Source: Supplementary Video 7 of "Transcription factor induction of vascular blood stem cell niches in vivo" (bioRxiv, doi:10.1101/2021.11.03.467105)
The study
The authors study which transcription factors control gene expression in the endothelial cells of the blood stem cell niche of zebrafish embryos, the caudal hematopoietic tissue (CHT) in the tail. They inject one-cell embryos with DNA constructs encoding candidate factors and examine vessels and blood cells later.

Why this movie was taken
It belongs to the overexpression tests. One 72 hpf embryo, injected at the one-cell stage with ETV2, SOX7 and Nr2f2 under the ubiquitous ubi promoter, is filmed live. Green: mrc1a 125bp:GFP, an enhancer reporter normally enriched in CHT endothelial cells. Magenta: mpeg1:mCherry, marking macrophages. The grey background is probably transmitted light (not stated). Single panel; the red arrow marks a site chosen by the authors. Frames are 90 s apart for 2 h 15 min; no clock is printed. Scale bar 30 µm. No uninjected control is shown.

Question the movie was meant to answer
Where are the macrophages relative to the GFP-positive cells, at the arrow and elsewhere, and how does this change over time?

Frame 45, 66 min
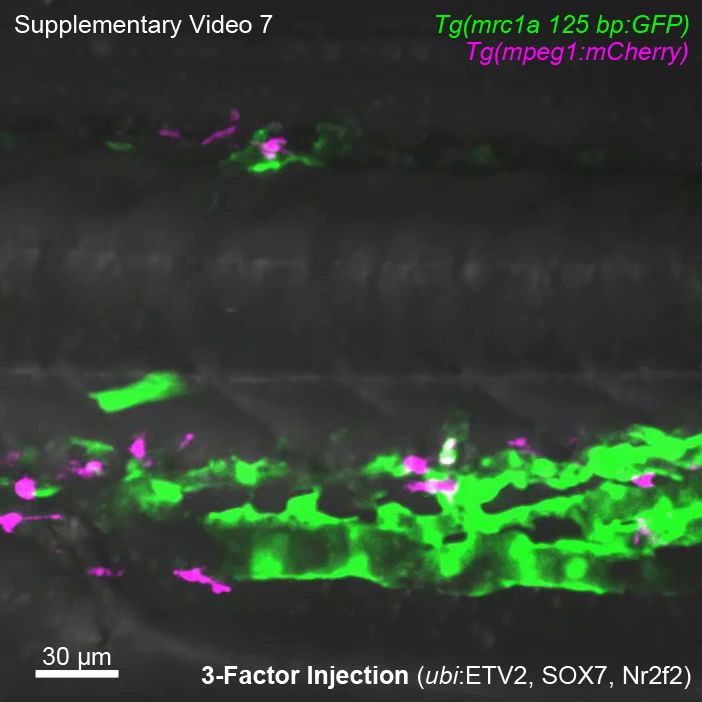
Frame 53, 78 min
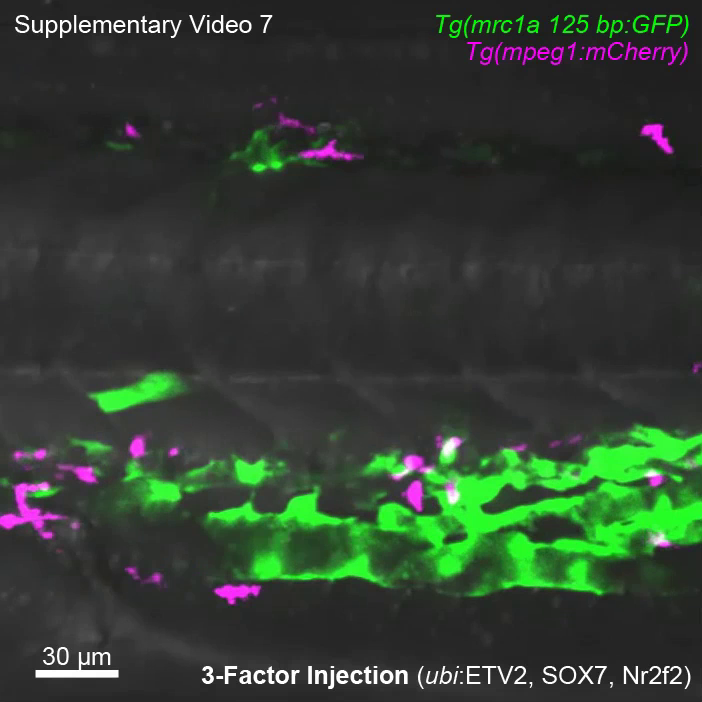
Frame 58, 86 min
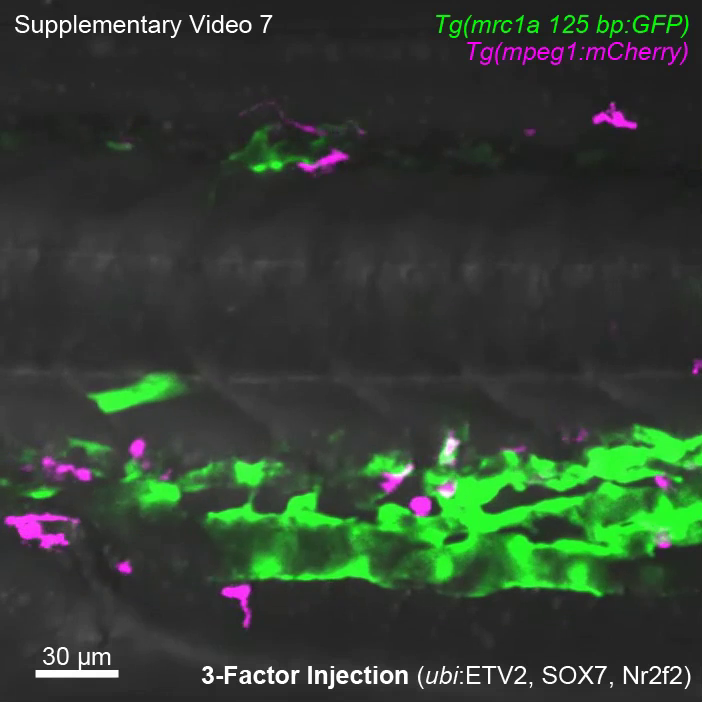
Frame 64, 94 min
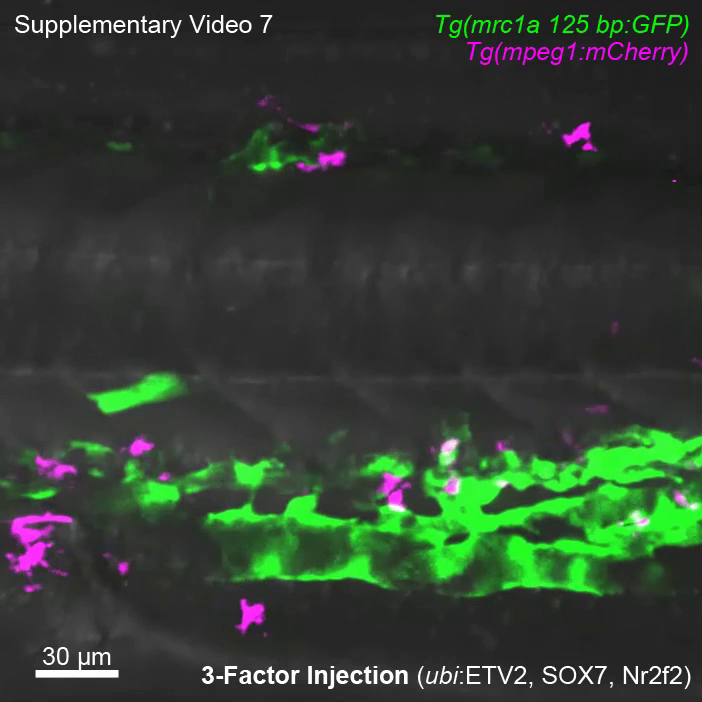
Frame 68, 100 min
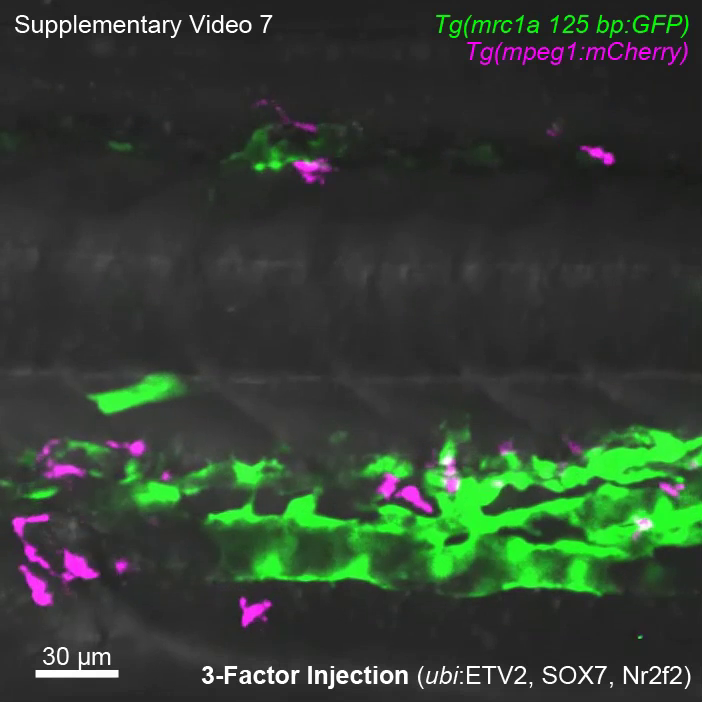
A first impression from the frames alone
The ectopic GFP-positive body pinches as a macrophage crosses it, then loses only one lobe. Frames: one bright spindle becomes two lobes at 66-69 min, when a macrophage body overlaps the cluster. The lobe away from the process fades after about 96 min and is a trace by 120 min. The other lobe and the muscle-like cell stay bright, which argues against general bleaching or focus loss. No mCherry lies over the lobe as it fades, so visible engulfment does not explain it. Inference: the macrophage may have pressed on, cut or nibbled the cell, or an unstable reprogrammed cell may be retracting or dying locally. The delay of about 30 min between pinching and loss is unexplained.

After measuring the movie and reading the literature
Glowing cell splits, half fades; cause unproven
In one zebrafish embryo, a bright, artificially induced vessel-like cell body splits in two just after a macrophage brushes it and its left half then fades, but that half had been shrinking for an hour before, so the macrophage's role is unproven.

First, what cannot be settled: there is one event in one embryo, in projection, with clipped green, no macrophage-free comparison and no marker of membrane, nucleus or death. Cause is untested.

What is seen. A bright GFP-positive body in the arrowed dorsal cluster is one spindle until 66 min. In frame 45 a macrophage overlaps its upper edge near the future neck. The neck then falls from 0.95 to about 0.5 of the weaker lobe by 73 min. The left lobe drops clearly below saturation after about 110 min and is a trace by 130 min. The right lobe, muscle-like cell and CHT network stay bright, so general bleaching is not the cause.

What changes in the first reader's story. The left end shrinks from the start: its bright area falls from 216 to 86 pixels by 67.5 min, with a plateau at about 18-35 min. The supposed 30-minute delay is largely clipping: the core reads 255 until the lobe is nearly gone. Loss was slower, not faster, around the pinch.

The macrophage link is weak. Magenta lies within 1.5 um of the body in 33 of 91 frames, and 1 of 3 contact episodes with enough follow-up preceded a neck. The neck deepened again at 100-105 min with no contact in frames 48-87. Against this, the first neck followed its overlap by one or two frames. Macrophage green neither shows nor excludes uptake.

I lean to continuing shape change of one or two ectopic cells, at about 0.45. The right side brightens 1.5-1.7-fold, mostly by 45-60 min, and both edges move right. But from frame 29 the left loses 28.9k units and only about 10.4k reappears to the right and above; the total falls 18 per cent. The late fade is thus not explained by transfer in these clipped sums, and movement in depth or local loss remain open.

The authors describe shape change and migration of ectopic GFP cells and, in Video 5, a cell that dies or fragments; puncta appear there, none here. For this movie they report only macrophage association, with a still in Extended Data Fig. 10d. Other figure images were not opened.

The nearest paper opened, PMC3708712, shows Etv2-induced muscle-derived cells retracting, becoming spindle-shaped and sometimes dying. PMC6028026 shows macrophage-assisted vessel regression in wounds. What is left as new is one unexplained split beside a macrophage.

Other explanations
1. Two overlapping cells, or motion in depth/rotation, about 0.2. FOR: a second bulge near x 275 precedes the crossing (rim trace); late loss is not balanced; a nearby dorsal patch falls to about 0.5 and a left strand to about 0.6. AGAINST: left centroid moves no more than about 2.5 px in y; muscle and net stay steady, though they do not exclude local depth motion.
2. Macrophage pressure triggers the first neck, not the later loss, about 0.18. FOR: overlap at frame 45, neck from 46. AGAINST: 1 of 3 contact episodes; projection only; the neck deepens again without contact.
3. Macrophage nibbling or erosion of the left end, about 0.07. FOR: magenta at the left tip for most of the first 40 min while that end shrinks. AGAINST: shrinkage continues after it leaves. The crossing macrophage's median green is 43-78 before (frames 39-42) and 61-72 after (53-64), against 46-57 in a distant one; that is slightly higher than the distant one and than two or three of the four 'before' values, and 106 at frame 67, where it may overlie the GFP tail. Uptake is therefore neither shown nor excluded, and quenching could hide it.
4. Local death or loss of the lobe, about 0.07. FOR: unbalanced late loss; authors report death or fragmentation in Video 5. AGAINST: no beads or debris seen; no death marker.
5. Division, about 0.02: lobes look like daughters at 70 min, but one fades and the neck refills.
6. Bleaching, display or compression, about 0.01.

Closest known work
Nearest opened: PMC3708712 (passages). Etv2 turns fast muscle into endothelium; cells retract from fibre shape, become spindle-shaped with vacuoles, extend processes, and some appear to undergo apoptosis. Same: remodelling or loss of ETV2-induced cells. Differs: one factor, no macrophages in the passages read, longer time scale. Left as new: only one split-and-fade sequence beside a macrophage.
PMC6028026 (passages): wound macrophages promote vessel regression and contain engulfed endothelial GFP. Differs: wound, days, depletion tests, visible engulfment.
PMC4401649 (passages): normal vessel pruning by rearrangement without apoptosis. Differs: self-fusion in normal vessels.
PMC8318303, PMC4401640, PMC5493593: search openings only, not opened.
No paper in these searches reports a macrophage pinching an induced niche endothelial cell; the search covers titles and abstracts only.

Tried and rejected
Bleaching: muscle and net flat. Global focus loss: same references flat; local depth motion stays open. Drift: up to about 6 px down and 4 px left, opposite in x to the body's movement. Magenta display hiding green at the neck: the neck persists after the macrophage moves off. Repeated frames: one near-identical transition, 3-4, outside the event. My first muscle region was misplaced and gave a false fall; corrected in a check. My first draft said much of the signal shifts rather than vanishes; after frame 29 the sums do not support that, so it is withdrawn. Video 6: one ectopic body grows and reshapes without comparable loss.

